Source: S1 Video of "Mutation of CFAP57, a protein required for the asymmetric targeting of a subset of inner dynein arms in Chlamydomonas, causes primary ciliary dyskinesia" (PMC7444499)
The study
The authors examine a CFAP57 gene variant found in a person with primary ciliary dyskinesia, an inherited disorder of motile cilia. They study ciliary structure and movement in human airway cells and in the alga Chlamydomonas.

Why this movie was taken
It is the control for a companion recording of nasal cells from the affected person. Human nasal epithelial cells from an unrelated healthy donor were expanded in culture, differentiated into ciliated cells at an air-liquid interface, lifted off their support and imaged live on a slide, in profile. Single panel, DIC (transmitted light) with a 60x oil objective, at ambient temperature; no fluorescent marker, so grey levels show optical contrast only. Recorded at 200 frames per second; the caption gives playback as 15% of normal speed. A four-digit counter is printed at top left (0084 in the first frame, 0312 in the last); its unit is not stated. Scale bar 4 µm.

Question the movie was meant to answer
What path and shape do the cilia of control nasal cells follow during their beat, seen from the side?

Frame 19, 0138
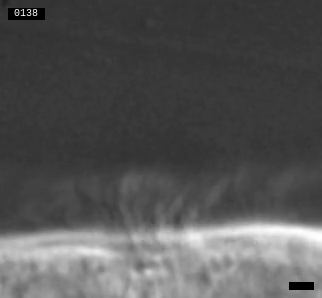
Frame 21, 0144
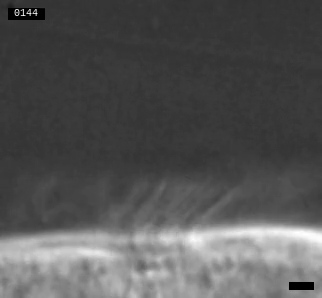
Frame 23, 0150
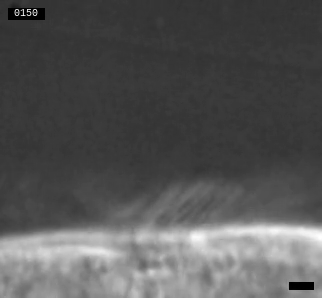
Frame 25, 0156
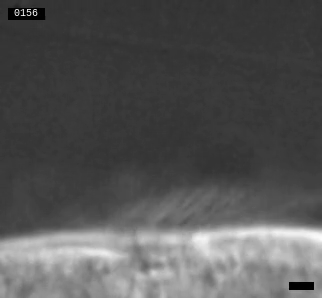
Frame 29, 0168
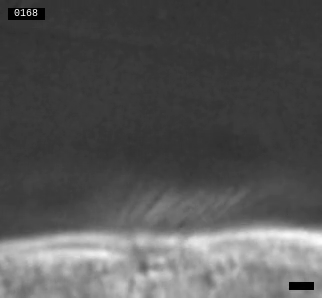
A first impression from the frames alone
Order of switching reverses between the two halves of the beat: left cilia enter recovery first, right cilia enter the power stroke first. Seen: left shafts steepen and curve first at about 0165-0180 and 0243-0255. Right shafts turn first at about 0138, 0213 and 0285, splaying the tuft into a V. The right-side shafts then stay almost still for about 20 counts, the left ones for about 10. A travelling wave with one fixed delay cannot give opposite orders at the two reversals. Inference: duty ratio (time spent parked versus moving) differs across a tuft only a few micrometres wide, so each reversal may be set locally, by axonemal stress or by the neighbours' flow, rather than by one shared phase. Different depth or beat-plane orientation could mimic this.

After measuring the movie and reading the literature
Fast stroke staggered; return-stroke order unclear
In one tuft of healthy human nasal cilia, the left edge joins the fast stroke later than the centre-right cilia in two of three beats clearly and in the third less surely, but whether the left really leads the slow return depends on how it is measured.

The cilia of this control tuft sweep quickly rightward, rest leaning right, and return slowly leftward, three times in 77 frames. The first reader claimed that left cilia begin the return first while right cilia begin the fast stroke first.

What would decide the matter, several focal planes, single cells and many beats, is not in these movies. The one test independent of tilt, the reversal of motion near the base, shows left-first recovery clearly in 0 of 3 beats. The claimed reversal of order therefore rests on lean angle alone, where it appears in 3 of 3 beats at one height and threshold.

The fast-stroke half is firmer. Around frames 18-19, 43-45 and 68-70 right-hand shafts already lean right while left ones are upright or leaning left. After sway correction, 34 of 36 absolute lean readings and 30 of 36 scaled ones put the right earlier. These are repeat readings of three beats in one tuft. Velocity agrees in sign, but the earliest position is centre-right in beats 1 and 2, the two edges are equal in beat 1, and the third value is inflated by matching errors. Synthetic tufts beating in unison give no such order.

The recovery half is weak. Left shafts steepen sooner at the start, 10 of 12 readings at the scaled 75% level, but the order is gone by late recovery. A synchronous fan of tilts can imitate the absolute reading, and a synthetic tuft with truly opposite delays is under-read, so neither a yes nor a no is secure. Longer rest on the right holds in one of two intervals.

The modest explanation is a short metachronal tuft whose lag differs between fast and slow strokes (inference). Two groups at different depth or phase are a close rival: the left edge is less sharp, and in beat 2 the delay changes almost in a step near x=120-135. Cause, whether axonemal stress, flow or contact, is untested.

The patient's movie shows no reversal in six readings on a curved surface; the tracheal control could not be measured. The source paper's Fig 3D traces three control cilia at two moments, and the passages read give no timing between cilia. Metachronal lag is well known. Sequential power with near-synchronous recovery is named hybrid metachrony in crustaceans, and a nasal-edge study assigns one phase per position. The 1981 rabbit trachea films could not be read. What is left is small: separate timing of the two reversals in one tuft.

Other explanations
(1) Two groups of cilia, cells or depths, each with its own phase or beat plane (about 30%). For: the left edge is less sharp; the width of about 15 um allows two cells; in beat 2 the velocity delay falls from 42.9 to 39.8 between x=120 and 135 and is then flat, like a step; long left-leaning time is confined to x=110. Against: the lean map changes more gradually.
(2) Geometry, i.e. fixed tilt or fixed-point sampling of leaning shafts, making the recovery order while the power order is real (about 20%). For: synthetic fan gives up to +4.4 at recovery, base velocity shows 0 of 3, and the most left-leaning angle varies with x, -28 to -47 degrees. Against: parked lean is nearly flat, 48-57 degrees, and the normalised 75% slopes are not produced by the synthetic fan.
(3) Left-right phase drift from unequal frequencies (about 5%). For: recovery order weakens over beats. Against: power order does not grow steadily in lean.
(4) One fixed-delay wave or sway (about 5%). Against: opposite lean signs and stabilisation. For: velocity alone does not show opposite signs.

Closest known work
Nearest in form, PMC10303694 (opened at matched passages): hybrid metachrony of crustacean pleopods, sequential power stroke and near-synchronous recovery; differs in being centimetre limbs at high Reynolds number. Nearest in material, PMC5510807 (opened at passages): human nasal edges in profile, one FFT phase per position, which cannot separate lags at the two reversals. PMC9680496 (passages) and PMC11048255 (passages): fast effective and slow recovery strokes, antiplectic waves and neighbour lags; no separate lags in the passages read. PMC10556628 (passages): model in which coupling differs on the two sides and order spreads from an edge; single phase. PMC13672628: opened, no match for the terms. Not readable: Sanderson and Sleigh 1981, cited in PMC11048255; from memory it describes a rest after the effective stroke and recovery spreading to neighbours. Left as new: at most separate timing of the two reversals in one human nasal tuft.

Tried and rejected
Raw lean at fixed height gave a clean wedge, but its recovery side can be faked by a fan of tilts. Optical flow higher in the tuft jumped between shafts and was not used. S2 at low heights mixed shafts and gave scattered times. S4 kymographs were unreadable. Steady phase drift was not supported. Searches found no direct airway match. No calls remained for further tests.

